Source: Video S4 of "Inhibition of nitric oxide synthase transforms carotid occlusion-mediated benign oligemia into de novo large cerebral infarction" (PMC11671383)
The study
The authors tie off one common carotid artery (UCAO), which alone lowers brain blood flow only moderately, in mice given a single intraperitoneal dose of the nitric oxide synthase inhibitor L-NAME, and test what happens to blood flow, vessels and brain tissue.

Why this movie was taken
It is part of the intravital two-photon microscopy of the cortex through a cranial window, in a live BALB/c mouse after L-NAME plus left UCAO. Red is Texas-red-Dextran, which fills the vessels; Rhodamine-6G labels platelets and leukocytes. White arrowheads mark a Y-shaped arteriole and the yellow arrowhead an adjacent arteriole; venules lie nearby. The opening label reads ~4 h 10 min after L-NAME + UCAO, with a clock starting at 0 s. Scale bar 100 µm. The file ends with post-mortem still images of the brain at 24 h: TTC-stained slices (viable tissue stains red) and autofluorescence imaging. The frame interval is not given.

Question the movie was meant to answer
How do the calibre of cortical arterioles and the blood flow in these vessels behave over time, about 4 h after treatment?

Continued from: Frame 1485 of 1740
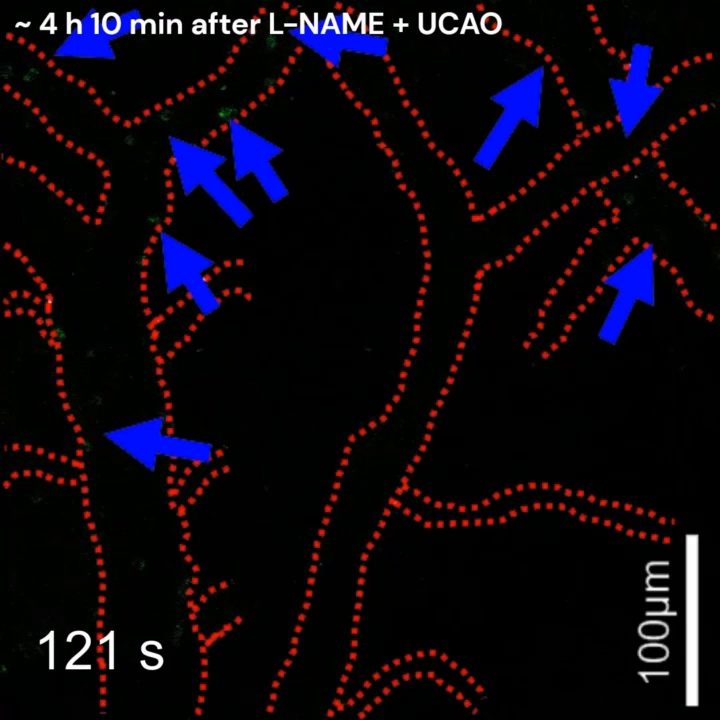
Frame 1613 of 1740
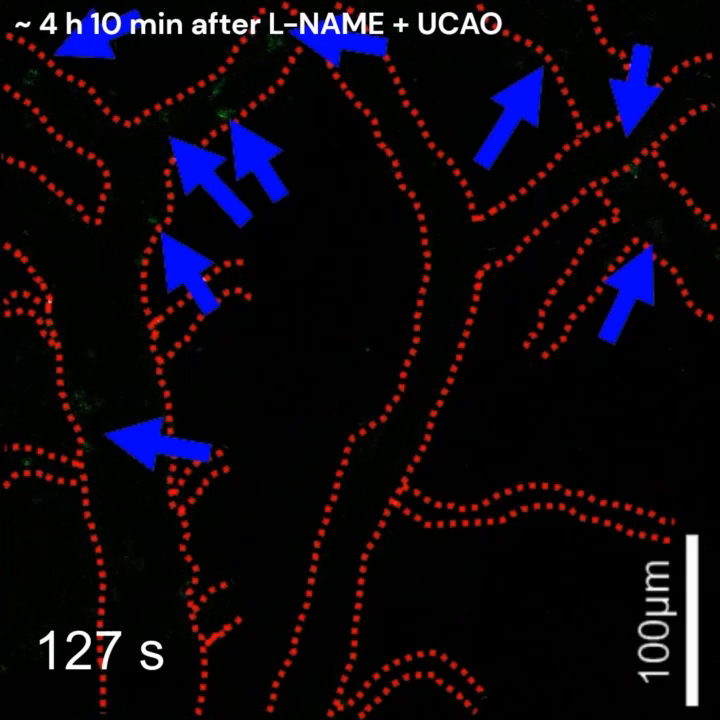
The large venule keeps a set of Rhodamine-6G-labelled cells on its wall while blood carries others past. Bodies in the tributary, below the confluence and beside a lower side branch hold position for another 6 s, which brings their stay to about a minute. The faint body near the opposite wall also remains where it stopped.

Another labelled cell shows the step before arrest. It travels down the venule along that same wall at an average of about 20 µm/s, slower at first, and passes the stopped body without joining it. This slow, wall-hugging travel is what selectin-mediated rolling looks like. Fainter bodies appear elsewhere in the lumen at changing places, so the venule is still flowing. In the venule near the Y, some labelled cells pass through while one faint body stays near the tributary's mouth.

The held cells do not visibly accumulate or build a plug. This fits leukocytes, perhaps with platelets, rolling and then binding on activated endothelium without clot growth. Arterioles still show no clear labelled body.

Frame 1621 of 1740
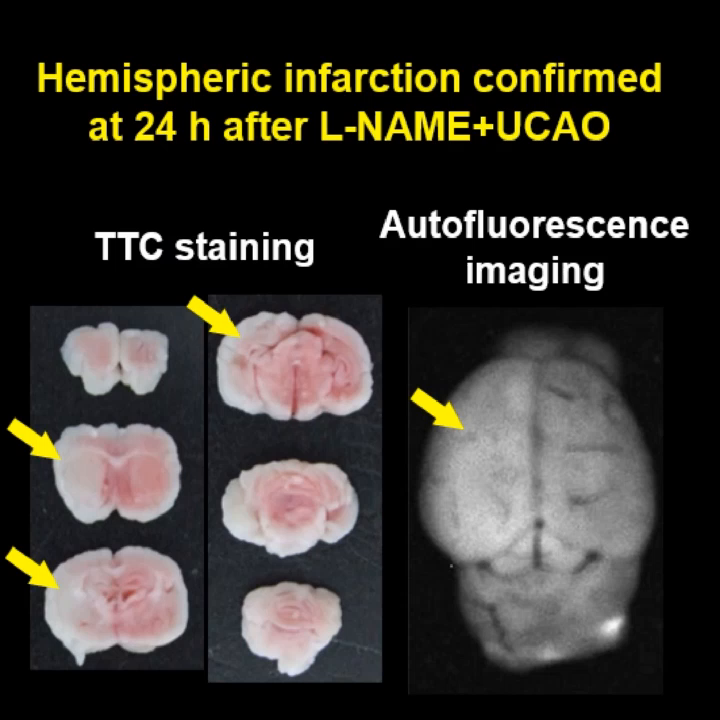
By 24 h, much of the brain on one side, presumably the ligated left, has died. In living tissue, mitochondrial dehydrogenases reduce TTC to its coloured formazan. On the arrowed side the striatum and lateral cortex stay pale across several slices, while the opposite striatum and midline structures stain. The paleness spans deep and cortical territory, which fits hemispheric failure of supply rather than blockage of one small pial branch. Some opposite outer cortex is also pale, so staining alone does not draw a sharp border.

The same hemisphere autofluoresces more brightly and shows fewer dark surface vessels, probably because less haemoglobin absorbs light there, although altered mitochondrial flavins could contribute.

The near-complete arteriolar reopening seen at 4 h therefore did not secure survival. Reduced inflow and repeated constrictions without NO could add up to lethal energy failure, but the hours between were not filmed, so the observed constriction cannot be named as the cause.

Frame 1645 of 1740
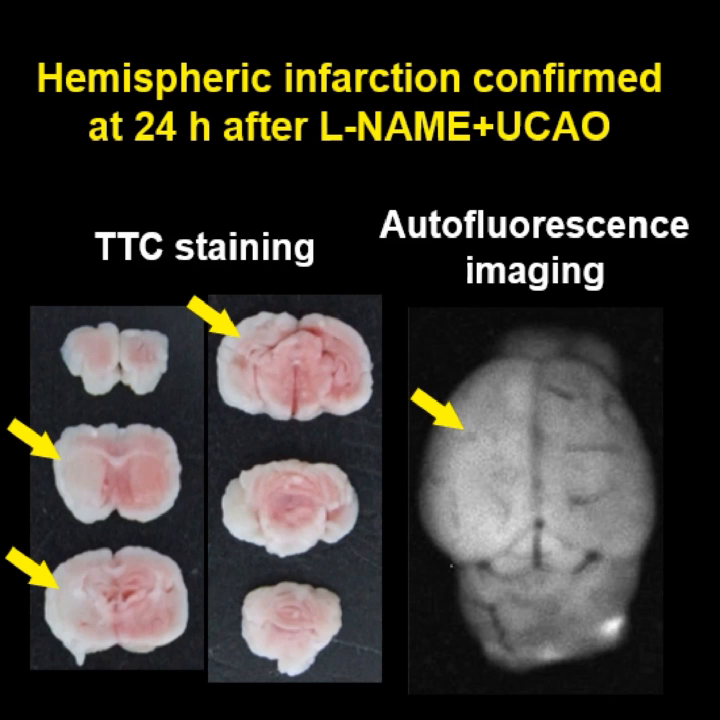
The tissue did not change over this interval: these are the same post-mortem stills, so they record the 24 h outcome and cannot show whether the infarct was still growing.

The pattern of survival does add something. Deep midline tissue, probably thalamus and brainstem, stains on both sides, while the striatum and lateral cortex on the arrowed side stay pale, and the paleness reaches the lateral cortex of a more posterior slice. In mice, the carotid mainly feeds the pale regions, whereas vertebrobasilar vessels largely supply the spared midline and hindbrain. The damage therefore probably follows the reach of the tied carotid. L-NAME acts throughout the body, so this one-sidedness fits a combined injury, in which lost NO becomes lethal where inflow is already reduced. No animal given either treatment alone is shown here to test that.

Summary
Pial arterioles set cortical blood flow through smooth-muscle tone, which endothelial NO normally restrains. About 4 h after L-NAME plus carotid ligation, the Y-shaped arteriole was wide open at 0-4 s (trunk about 33 µm), and a labelled cell moved through the large venule at 50-75 µm/s. After an unfilmed gap the trunk was constricted at 65 s (about 22 µm below the fork, 14-15 µm in the lower stretch) and reached about 14 µm by 73 s. Relaxation began in the lower stretch at about 75 s, while one branch tightened until about 80 s (about 8 µm). The trunk regained about 24 µm by 89 s, 29 µm by 107 s and a near-plateau of 30 µm by 112 s. The thin adjacent arteriole lost its dye and refilled; venules kept their calibre. Venous red cells slowed to about 12 µm/s at 74-76 s, then sped up to about 40 µm/s by 82 s. Labelled cells, probably leukocytes with or without platelets, stayed on venular walls for about a minute as others rolled or flowed past. At 24 h, striatum and lateral cortex on the arrowed side were largely TTC-pale, so reopening at 4 h did not secure survival.

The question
The movie answers both parts. Calibre: the arterioles constrict strongly but reversibly within about two minutes (frame 5 open, 121 narrowed, 329-490 narrowest, 709 recovering, 1133-1265 near plateau), and venules do not change width. Flow: venous blood becomes sluggish and then recovers with the arterioles. Red cells become separately visible and slow, one labelled cell almost stops from about 66 to 78 s and then moves off (frames 157-540), and one tributary briefly flows backward at about 79-87 s. Arteriolar velocity itself could not be measured, and venous speeds before and after the event come from a few labelled cells that may roll. Onset is hidden between 4 and 65 s, and with one episode filmed, recurrence is unknown. The movie does not link this episode causally to the 24 h infarct (frames 1621-1645).

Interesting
First, constriction and relaxation were staggered, and a wider segment persisted near the adjacent arteriole's origin. This could reflect a travelling signal, such as spreading depolarization, or local differences in smooth muscle. A companion movie of the study shows perfusion loss spreading across one hemisphere within about 40 s, which fits the first. The stagger is certain, its cause is not. Calcium or potassium imaging with DC recording, through the missing minute, would test it.

Second, two tributaries of one venule recovered out of step, one speeding up while its neighbour reversed. Upstream beds may reopen unevenly, leaving some tissue undrained for longer. The reversal rests on a few red-cell tracks, so confidence is moderate. Line scans in paired tributaries and their feeding arterioles would test it.

Third, labelled cells were firmly held on venular walls, through low and returning flow, without building a plug, and arterioles held none. This suggests endothelial activation rather than platelet plugging. Adhesion is fairly certain; cell identity and the role of NO are not. Cell-specific antibodies, P-selectin blockade and single-treatment controls would test them.

